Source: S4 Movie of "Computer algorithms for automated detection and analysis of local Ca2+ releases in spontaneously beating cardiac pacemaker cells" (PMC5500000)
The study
The authors film calcium in single sinoatrial node (heart pacemaker) cells isolated from rabbit and guinea pig, and write software to remove contraction movement and to detect local calcium releases (LCRs) from the sarcoplasmic reticulum in two dimensions and time.

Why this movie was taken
It illustrates the detection program, XYTEventDetector, on one spontaneously beating cell, rabbit according to the text. Grey level is fluo-4 fluorescence (brighter when calcium rises). A coloured border marks the perimeter of each LCR the program detects; the colours only tell LCRs apart. Single panel, a program window; the top line gives frame number, cycle, LCRs in the current frame and total LCRs found. Recorded at 35°C with a x63 lens at 100 frames per second (10 ms per frame); duration 600 ms. No scale bar. The camera, and whether this cell was first made motionless by the authors' other program (SANC Analyser), are not stated for this movie.

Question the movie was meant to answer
Where and when does the program detect local calcium releases in a beating pacemaker cell, and how does each outlined release change over time?

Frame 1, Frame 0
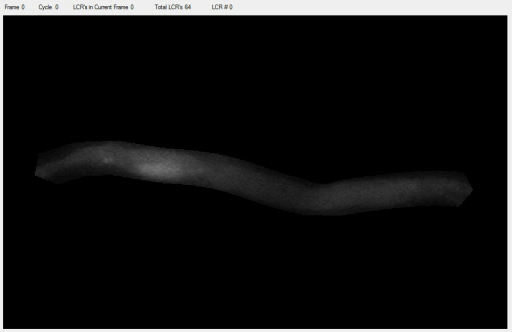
This single sinoatrial node cell, a long, thin, gently bent pacemaker myocyte, fires on its own because two coupled systems drive it. In such cells, SERCA loads the sarcoplasmic reticulum (SR) with calcium after each beat. As the store refills, clusters of ryanodine receptors, many just beneath the surface membrane, open spontaneously and release small puffs or wavelets, the LCRs. The sodium-calcium exchanger extrudes that calcium, carrying inward current that, with other pacemaker currents, speeds diastolic depolarization until L-type channels fire an action potential and trigger a cell-wide transient. Fluo-4 reports cytosolic calcium, not voltage, so the movie probes where and when release escapes the SR between beats.

For now the cell appears to be at low calcium, probably in diastole: fluorescence is dim along most of its length, with no whole-cell transient, and the program counts no LCR in this frame (the 64 is its total for the recording). The brighter oval lying along the cell's axis toward one end is probably the nucleus, where fluo-4 often reads brighter, though one frame cannot exclude residual or local calcium. The faint small spot nearer that end could be an undetected weak release or a fixed dye-rich structure; persistence over time will distinguish these.

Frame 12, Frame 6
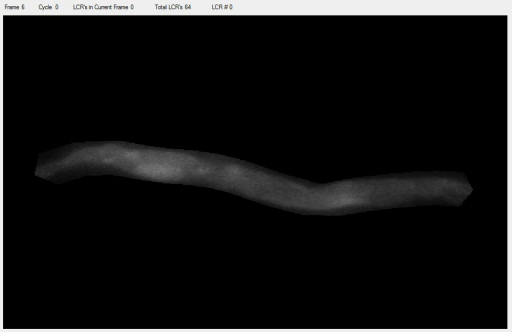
The cell has moved from quiet diastole into spontaneous SR release, at several sites within 60 ms. The clearest release ignites as a small spot near the membrane on the outer side of the bend and lengthens along that edge in both directions, each front gaining about 2% of the cell's length per 10 ms. Its brightest part then shifts toward the far end while the origin fades. That travel suggests a wavelet, with calcium from one ryanodine receptor cluster recruiting the next; the dimming behind it fits local closure or depletion, plus diffusion and reuptake. A second release ignites mid-cell at Frame 3 and spreads until it meets the wavelet, and a third glows near the far end for about 30 ms.

The stretch from mid-cell to the bend is now raised mainly by these merging releases, though a fainter rise elsewhere could be the foot of an action-potential transient. If this is late diastole, exchanger current would be growing. The program still counts zero, so it is missing or excluding these events, perhaps because cycle 0 is incomplete. The core of the bright oval does not share the rise, supporting a nucleus, and the small spot near it persists, favouring a fixed structure.

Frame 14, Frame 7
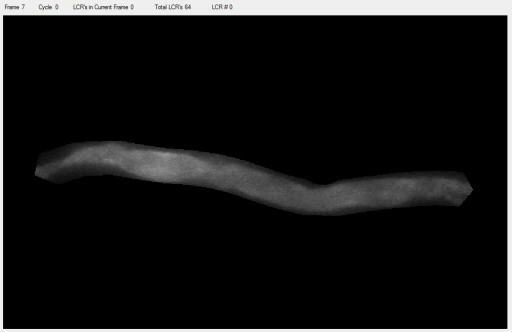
The cell has probably just fired, so release is switching from scattered, local events to a synchronized whole-cell transient. Within 10 ms fluo-4 brightens along almost its entire length, including both ends, and the separate mid-cell spots and the wavelet front at the bend blend into the rising background. The wavelet's fronts had been advancing only about 2% of the cell's length per 10 ms, so spread from those few sites could not cover the cell so quickly. An action potential could: it reaches all the membrane almost at once, and L-type calcium entry then triggers many ryanodine receptor clusters together.

The rise is still uneven, with a new bright streak under the membrane beside the putative nucleus and patches toward the far end, suggesting that some clusters open earlier or more strongly. The core of the oval, along the opposite edge, rises least, as expected of a nucleus that fills by diffusion from the cytosol. The stretch from mid-cell to the bend was already raised by merged local releases, so only part of its calcium belongs to this beat. The detector still marks no LCR.

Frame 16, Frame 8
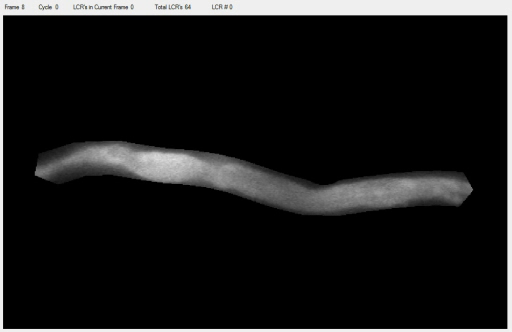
The pacemaker cell is on the steep upstroke of its calcium transient, with L-type entry probably still triggering SR release faster than SERCA and the sodium-calcium exchanger can remove calcium. Fluo-4 brightens again along the whole cell within 10 ms, both ends included, rather than spreading from one front, which strengthens the case for an action potential as the synchronizer.

The streak beneath the membrane beside the putative nucleus no longer stands out, because calcium around it has caught up. That fits early-opening clusters being joined by their neighbours, with diffusion helping to smooth the gaps. The largest gain is in the cytosol along this side of the oval, while the oval's core, nearer the opposite edge, gains less. That is what a nucleus should do: in ventricular myocytes loaded with fluo-4, the nuclear transient appears with a delay and decays more slowly than the cytosolic one (PMC6373492). The stretch from mid-cell to the bend gains least, but it was already dim at rest and partly raised by local release, so this need not mean a weaker trigger there.

The detector still outlines nothing, as expected when release is no longer local.

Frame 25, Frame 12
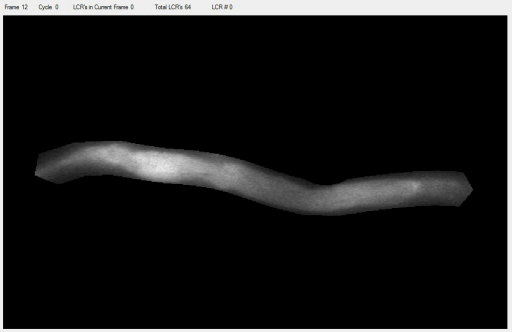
The pacemaker cell has passed the peak of its calcium transient, and removal now outpaces release. Fluo-4 averaged over the cell climbs for another 10 to 20 ms, then falls slowly, a rise much faster than the decay. That asymmetry fits brief, synchronized ryanodine receptor opening that ends as the store runs down and L-type entry wanes, leaving SERCA and the sodium-calcium exchanger to clear the calcium.

The phases differ along the cell. The two tips crest first and the core of the oval last, at Frame 10, about 10 ms after the cytosol beside it. That lag supports a nucleus filling and emptying by diffusion.

The far end loses its patches and dims first. It may release less or clear faster, being thin with more membrane and SR per volume. But contraction is a rival: in the uncorrected film of this same cell the thin end is pulled inward and blurs during these frames, so defocus may account for part of the dimming. A compact spot sharpens where the thicker cell body meets that end, and holds nearly still. It is either a dye-rich structure or clusters still releasing. The detector marks no LCR.

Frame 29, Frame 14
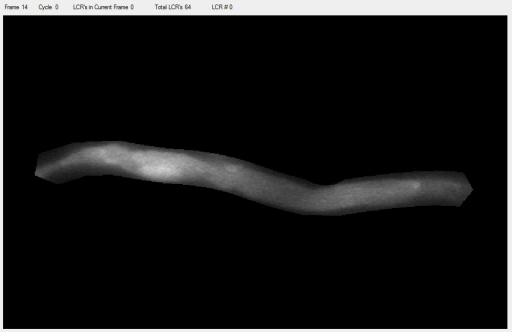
The pacemaker cell continues to clear calcium, with SERCA probably returning most of it to the SR and the sodium-calcium exchanger sending a share out. Fluo-4 falls over these 20 ms, most clearly from the oval to mid-cell, while the already dimmer bend and far end lose less. That fits removal that slows as cytosolic calcium drops, though a near-saturated dye would also understate the early fall in the brightest regions, and the far end may be relaxing back into focus.

The oval does not dim evenly: its bright part shrinks toward one long edge. That edge holds the core that filled last, so the simplest reading is that a nucleus lies against it and empties late, while the cytosol filling the rest of the cell's width clears sooner.

Mid-cell, a broad patch contracts to a small spot while dimming overall. This looks like a leftover revealed as its surroundings clear, not a new release. The spot at the border of the far end also stays put and fades in step with the cytosol around it, which favours a dye-rich or thicker structure over continued release, without settling it. The detector still marks no LCR.

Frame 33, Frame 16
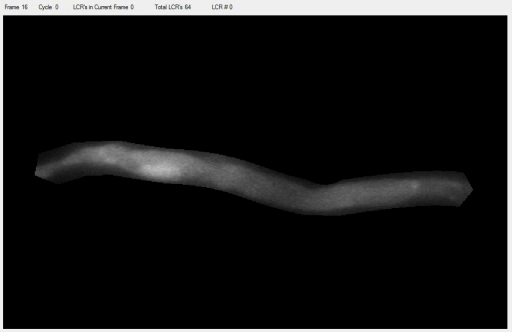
The pacemaker cell is still in the declining phase of its transient, with SERCA and the sodium-calcium exchanger presumably lowering cytosolic calcium while most ryanodine receptors stay closed. Fluo-4 falls steadily over these 20 ms along most of the cell, and no site brightens convincingly against that trend.

The small mid-cell spot blurs and all but merges with its dimming surroundings. Calcium there falls at much the same relative rate as next to it, so it shows no sign of renewed release, and a slightly thicker or more dye-rich stretch would fade the same way. The spot at the border of the far end dims too, but stays about 50% brighter than the cytosol around it and does not move. A signal tied so closely to the background favours a fixed feature over a cluster that is still releasing.

The oval stands out more as the cytosol toward mid-cell dims faster, as expected if a nucleus empties late, and its brightness still favours the edge where its core lies. The detector marks no LCR, consistent with the SR refilling and not yet releasing again.

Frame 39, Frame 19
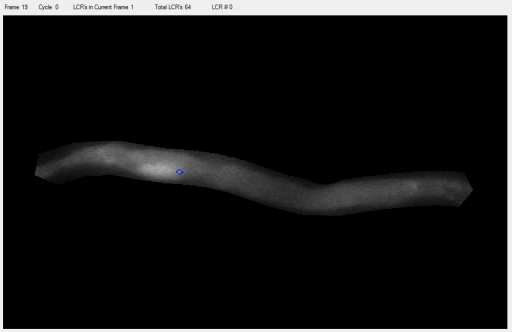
The pacemaker cell is still lowering its calcium about 120 ms after the upstroke, with SERCA probably refilling the SR for the next round of release. Fluo-4 has lost roughly three quarters of its rise, and the putative nucleus fades too while remaining the brightest region.

The program now marks its first LCR, a tiny site at the mid-cell edge of that oval. If real, a few ryanodine receptors there have recovered and reopened while neighbours stay closed, too little to interrupt the global decline. Calcium under the outline does not rise beyond the noise, however, and it does not spread. The site sits on the oval's steep brightness edge, where noise or uneven clearance could mimic a release; growth or travel in coming frames would favour a true LCR. The timing does not exclude one: in other rabbit pacemaker cells LCRs begin on the falling part of the transient, and these early ones are smaller, briefer and weaker than late ones (PMC3695077).

The spot at the border of the far end stays in place as calcium falls, still favouring a fixed structure.

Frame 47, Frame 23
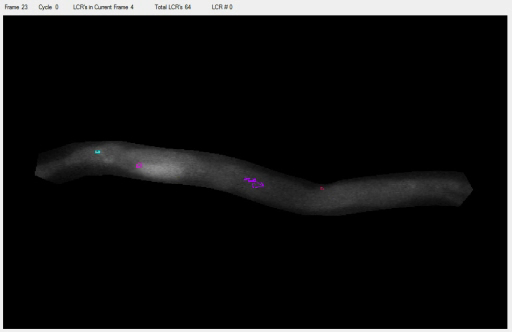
The pacemaker cell is still clearing calcium about 160 ms after the upstroke, and its SR may be starting to release again at scattered points. Fluo-4 keeps falling slowly along the whole cell, so SERCA and the exchanger still outpace any local release. The detector marks one site on the outer side of the bend, then none, then two, and now four, scattered from the nearer end, past the putative nucleus and mid-cell, to the inner bend.

A partly refilled store with recovering ryanodine receptors could produce such brief, independent openings. Yet none of these marks grows or travels, and each lasts a single frame. Most cover no measurable brightening; the best cases, one just past the bend at Frame 22 and the ragged one mid-cell now, rise by only 6 to 7%. The mid-cell mark is the most believable, because it lies where a release ignited at Frame 3. The mark of Frame 19 vanished within 10 ms, and although the same edge of the oval was marked again 30 ms later, that steep brightness edge could fool the program twice. I would call these weak openings or false detections, unlike the clear wavelet before the beat.

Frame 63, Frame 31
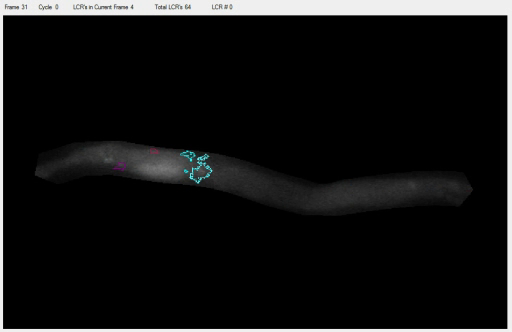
The pacemaker cell has reached its lowest calcium, about 240 ms after the upstroke, and local release is now strong enough to show against it. The putative nucleus remains brightest. Its SR has probably refilled enough for scattered ryanodine receptor clusters to reopen, and the detector marks sites throughout these 80 ms.

Most are tiny and vanish, but marks recur under the membrane along one side of the nucleus. From a compact mark on this edge at Frame 29, the program follows a single LCR: its outline covers the mid-cell half of the nucleus and nearly the cell's width 10 ms later, then moves off to sit just mid-cell of the nucleus. Calcium under it does rise, diffusely by about 5% at Frame 30 and now by about 12%, with a small bright spot in the outline. Weak release near the nucleus has therefore probably passed into a firmer one beside it.

The outline grew and moved faster than the wavelet at the bend travelled, so several clusters opening close together, or calcium spreading out of focus, may have been joined into one event. Its broken border also shows how near the threshold it is; persistence would strengthen it.

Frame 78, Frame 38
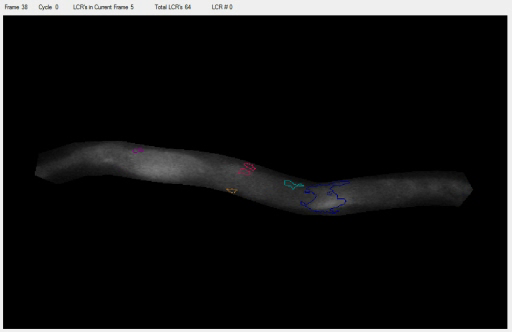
The pacemaker cell has returned to strong spontaneous release, probably in late diastole about 310 ms after the upstroke, with SERCA having refilled the SR enough for neighbouring ryanodine receptor clusters to recruit one another. The candidate beside the nucleus proved real: within 10 ms its outline closed around a bright spot about 20% above the preceding level, and raised calcium lingers there after the mark is lost. A second release crept along the membrane on one side of the nucleus toward the nearer end, about 1.5% of the cell's length per 10 ms. A third reignited mid-cell at Frame 34, where one began at Frame 3, and spread.

The clearest release starts at Frame 35 under the membrane on the outer side of the bend, near where the earlier wavelet's front ended rather than where it began. Over 30 ms it grows to a bright streak and runs toward mid-cell, back over the same stretch. Its outline now reaches across the cell. This reuse suggests excitable or well-loaded clusters that can conduct either way.

The raised calcium mid-cell comes mainly from these merging releases, so exchanger current is probably growing.

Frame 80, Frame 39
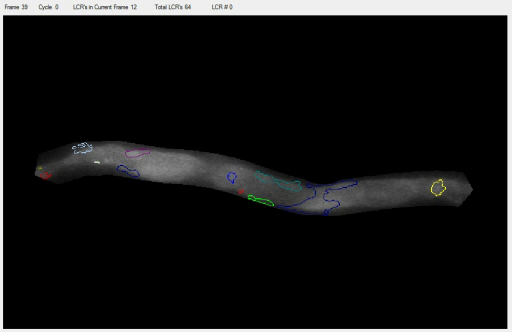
The pacemaker cell has probably just fired its next action potential, turning scattered SR release into synchronized release. Within 10 ms fluo-4 rises around the putative nucleus, mid-cell and toward the far end, too widely for the wavelet at the bend to have spread there, while the core of the oval again rises least. This repeats the pattern of Frame 7, giving a beat-to-beat interval of about 320 ms.

The bend wavelet's outline stretches further toward mid-cell along the outer edge, but its bright streak stands out less as calcium around it rises. The small site under the membrane beside the nucleus grows into an elongated patch close to a spot that lit just before the last beat, at Frames 5 and 6. A mark near the far end likewise lies where a release glowed at Frames 3 and 4. Clusters at these places may be the readiest to open.

The detector's count jumps from five to twelve, with marks near both ends. Many are probably early patches of triggered release rather than spontaneous LCRs, since threshold outlines cannot tell them apart. The mid-cell rise of Frame 38 began as local release 40 ms earlier, so it was not simply the foot of this transient.

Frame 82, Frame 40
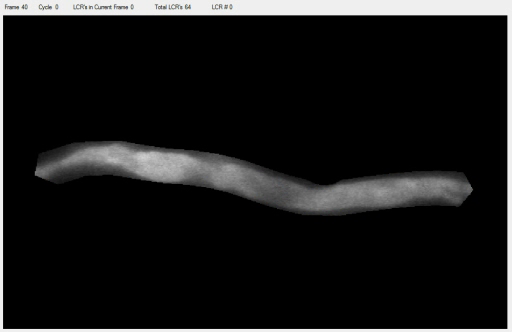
The pacemaker cell is now in the steep upstroke of its second transient, with L-type entry probably recruiting ryanodine receptor clusters along its whole length. Fluo-4 brightens in 10 ms from end to end, including the far end beyond the bend, which supports a fresh action potential rather than a wave spreading from the bend. The twelve outlined sites have dissolved into this rise and the detector drops to zero, as it did not mark the first transient either, so the program probably excludes global release.

A slight bright spot remains at the nuclear edge where a patch was outlined just before, consistent with an early-opening cluster, while the oval's core again gains less than the cytosol beside it, as a nucleus should. The stretch between mid-cell and the bend looks dim, but it is also the dimmest part of the cell body at rest and had already been raised by local release, so it is more likely thin than late. The bend itself brightens along with the far end despite its recent wavelet, so that release did not visibly prevent the site from joining the beat.

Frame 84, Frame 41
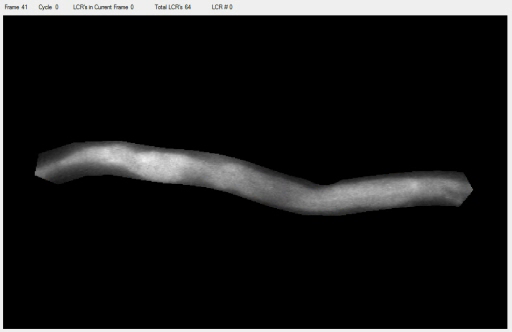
The pacemaker cell reaches about the top of its upstroke, some 20 ms after the second firing became visible, with SR release and L-type entry having together outpaced SERCA and the exchanger. Fluo-4 brightens further along most of the cell, most strongly around the putative nucleus, in the cytosol toward the nearer end and in the body beyond the bend, but by far less than in the previous 10 ms. The far end has almost stopped rising. The stretch between mid-cell and the bend gains no more than its neighbours and stays dimmer, as thin cytoplasm would.

The early spot at the nuclear edge persists within a brighter surround, so its clusters may still be releasing, or extra dye or depth may exaggerate it. Short of the far end, a compact spot sharpens about where one stood out after the first peak. Its return favours a fixed feature, either dye-rich or a strong release site, that brightens with calcium. The detector still marks no LCR.

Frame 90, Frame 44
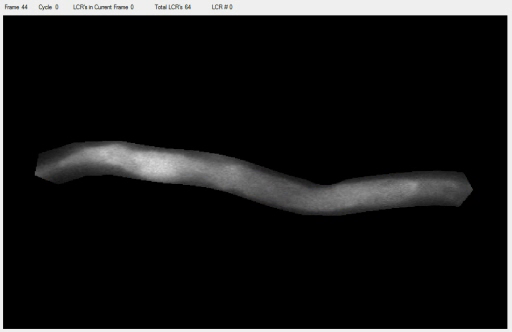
The pacemaker cell has crested its second calcium transient, and clearance by SERCA and the exchanger now exceeds release. Fluo-4 averaged over the cell peaks about 20 ms after this firing became visible, at Frame 41, and then falls. The core of the oval keeps rising until about Frame 43, some 20 ms later, as it also lagged in the first beat, which again marks it as the nucleus. The similar peak height suggests that the SR reloaded enough to support a similar release.

The decline is again uneven. The far end dims first and most, losing about 30% while the oval loses 5 to 10%. Thin cytoplasm, less SR or faster removal could explain this, but contraction repeats with every beat as well: in the uncorrected film of this cell the thin end again shortens and blurs at this phase, so optical loss may contribute.

The compact spot holds its place at the border of that dimmer end, which further favours a fixed feature, though the step in brightness beside it may sharpen it. The early spot at the nuclear edge blends into its surroundings, so release there no longer stands out.

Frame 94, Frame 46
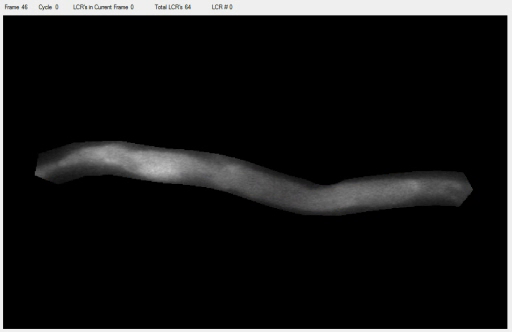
The pacemaker cell keeps clearing its second transient, with SERCA probably returning most calcium to the SR and the sodium-calcium exchanger extruding some. Fluo-4 falls smoothly over these 20 ms along most of the cell, with no site brightening against the trend, so most ryanodine receptors are probably closed again. About 70 ms after this firing became visible, the cell looks much as it did at the same phase of the first beat.

That repetition is informative. A mid-cell patch again shows as a faint, shrinking spot while its surroundings dim. Its return suggests a lasting local property, and because calcium there takes about 60 ms to fall by half, like the cytosol next to it, greater thickness or dye is likelier than slow removal. The putative nucleus again stays brightest toward one long edge, the edge where its core filled last, so this is probably where the nucleus lies rather than a chance release.

The detector marks no LCR, consistent with an SR still reloading.

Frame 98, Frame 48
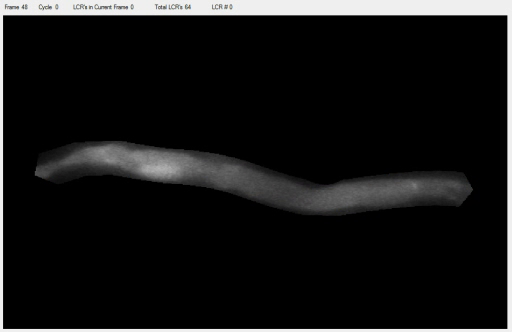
The pacemaker cell is still clearing its second transient, with SERCA and the sodium-calcium exchanger presumably lowering calcium while most ryanodine receptors stay closed. Fluo-4 falls modestly along most of the cell over these 20 ms, about 90 ms after this firing became visible, and the detector marks no LCR.

The mid-cell patch softens into its surroundings, as it did at this phase of the first beat, with nothing to suggest fresh release. The putative nucleus also fades, and its brightest part narrows further toward the same long edge, as cytosol across the rest of the cell's width clears ahead of the nuclear core.

The spot short of the far end remains a compact point about 50% brighter than the cytosol around it, the same contrast as at this phase of the first beat. A fixed position and a contrast that repeats so closely favour a dye-rich or thicker structure over a weak, undetected release.

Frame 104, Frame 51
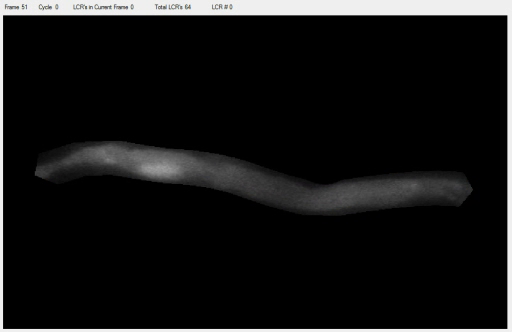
The pacemaker cell is late in clearing its second transient, with SERCA probably still reloading the SR and the exchanger still extruding calcium. Fluo-4 falls steadily over these 30 ms along the whole cell, about 120 ms after this firing became visible. The detector marks no LCR, whereas it marked a tiny site beside the putative nucleus at this phase of the first beat. This silence says little, because the program also missed the obvious wavelet before the first beat and may analyse only the interval between the two transients. What the fluorescence itself shows is a smooth decline with no local rise against it.

The mid-cell patch has almost dissolved into its surroundings. The spot short of the far end dims and softens too, without spreading, so nothing there looks like a growing release. Toward the nearer end, a small spot stands out again as the cytosol around it fades, roughly where one appeared at Frame 0, further favouring a fixed structure there.

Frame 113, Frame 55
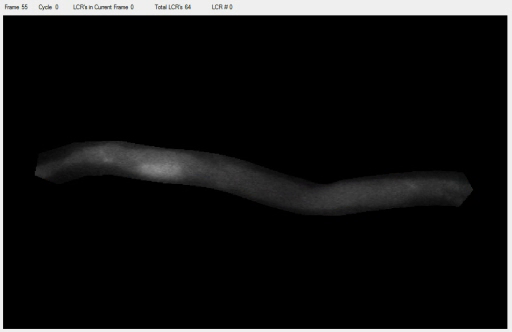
The pacemaker cell is still emptying its cytosol of calcium about 160 ms after its second firing, with SERCA probably refilling the SR and the exchanger still exporting a share. Fluo-4 drifts down along the whole cell over these 40 ms, with no growing or travelling local rise. The mid-cell patch is now hard to tell from its surroundings. The putative nucleus fades more slowly than the cytosol, as it should if it empties by diffusion, and remains brightest; the fixed spot toward the nearer end holds its place.

The detector stays at zero, whereas it marked four sites at this phase of the first beat. The outlines drawn between the two transients seem to account for essentially all of its 64 LCRs, so it probably analyses only that complete cycle. The absence of marks therefore cannot show that ryanodine receptors are quieter now; only the smooth decline suggests no large release.

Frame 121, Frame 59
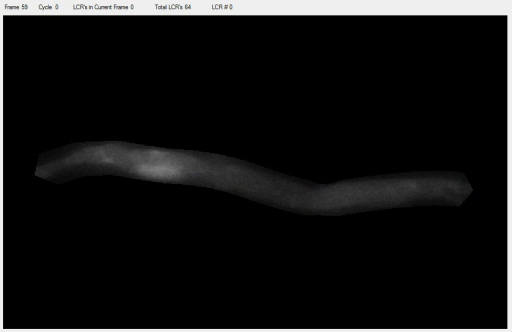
The pacemaker cell's SR is probably beginning to release locally again about 200 ms after the second firing, while SERCA and the exchanger still lower calcium elsewhere. Fluo-4 drifts down along most of the cell over these 40 ms, but in the last 10 ms a patch brightens by nearly 20% beneath the membrane beside the putative nucleus, on the long edge opposite its core. A weaker band brightens on the other edge, while the core itself does not, so calcium may be rising in the cytosol around the nucleus. A local rise against the global decline fits ryanodine receptor clusters opening as the store refills. A tiny spot just mid-cell of the nucleus shows shortly before and fades; it is weak, but it lies where the release of Frame 31 began.

The larger patch is the better candidate LCR. It sits on the edge along which a release crept at Frames 33 to 36, and it is already clear at a phase when that edge carried only faint marks in the first cycle. With the recording ending here, its growth or travel cannot be tested. The detector marks nothing despite this visible rise, supporting the idea that it analyses only the interval between the two transients.

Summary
This sinoatrial node cell cycles calcium between its SR and cytosol. From other work, spontaneous SR release drives sodium-calcium exchanger current, which helps bring the membrane to firing; voltage was not recorded here. At 0 ms calcium is low. By 60 ms a wavelet at the outer bend, spreading about 2% of the cell's length per 10 ms at each front, has merged with a mid-cell release. At 70 ms fluo-4 rises nearly cell-wide, too fast for those fronts, so an action potential probably synchronized release. The transient peaks at 90–100 ms, then decays slowly, presumably through SERCA and the exchanger. Calcium is lowest near 310 ms, when release becomes visible beside the putative nucleus; releases mid-cell and at the bend follow from 340–350 ms. A second transient starts around 390 ms, about 320 ms after the first, and peaks near 410 ms, with similar uneven clearance. At 590 ms a patch beside the nucleus brightens as calcium elsewhere falls.

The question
Largely answered for one cycle. The program marks sites only between the transients, from about 190 to 390 ms (Frames 19–39), and these seem to account for essentially all 64 LCRs. Early marks (Frames 19–28) are tiny, mostly last one frame, and cover little or no measurable brightening, so some may be false. From Frame 29 outlines persist and follow real calcium: one passes from the nucleus to its mid-cell side, brightening by about 20% at Frame 32; one creeps along the nuclear edge toward the nearer end for about 40 ms; one spreads mid-cell; and at the bend a spot becomes a streak over 30 ms and runs toward mid-cell. At Frame 39 twelve outlines probably include triggered release; at Frame 40 they vanish into the transient. Visible releases at Frames 1–6 and 59 go unmarked, probably because only the complete cycle is analysed.

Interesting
Release recurs at the same places before both beats: mid-cell (Frames 3 and 34), beside the nucleus (5–6 and 39), near the far end (3–4 and 39) and at the bend. At the bend the second wavelet starts near where the first one's front ended and runs back over the same stretch. These clusters may be unusually excitable; the recurrence is clear, the cause is a guess from two beats. Record many cycles, then stain the same cell for ryanodine receptors.

The core of the bright oval rises last and peaks 10–20 ms after the cytosol beside it in both beats, as nuclear calcium does in ventricular myocytes (PMC6373492). This is fairly secure; a nuclear stain would settle it. Releases skirt the core, and the patch at Frame 59 is clear at a phase when that edge carried only faint marks in the first cycle. Earlier coordinated release goes with shorter cycles in such cells (PMC3695077), so the next beat might have come early; the recording ends too soon to tell.

The far end dims first after both peaks, up to a compact, fixed spot. Thin cytoplasm, less SR or faster removal could explain this, but the uncorrected film of this cell shows that end shortening and blurring then. Confidence in a calcium cause is low. Ratiometric or volumetric imaging, or the same cell with contraction blocked, would separate these.

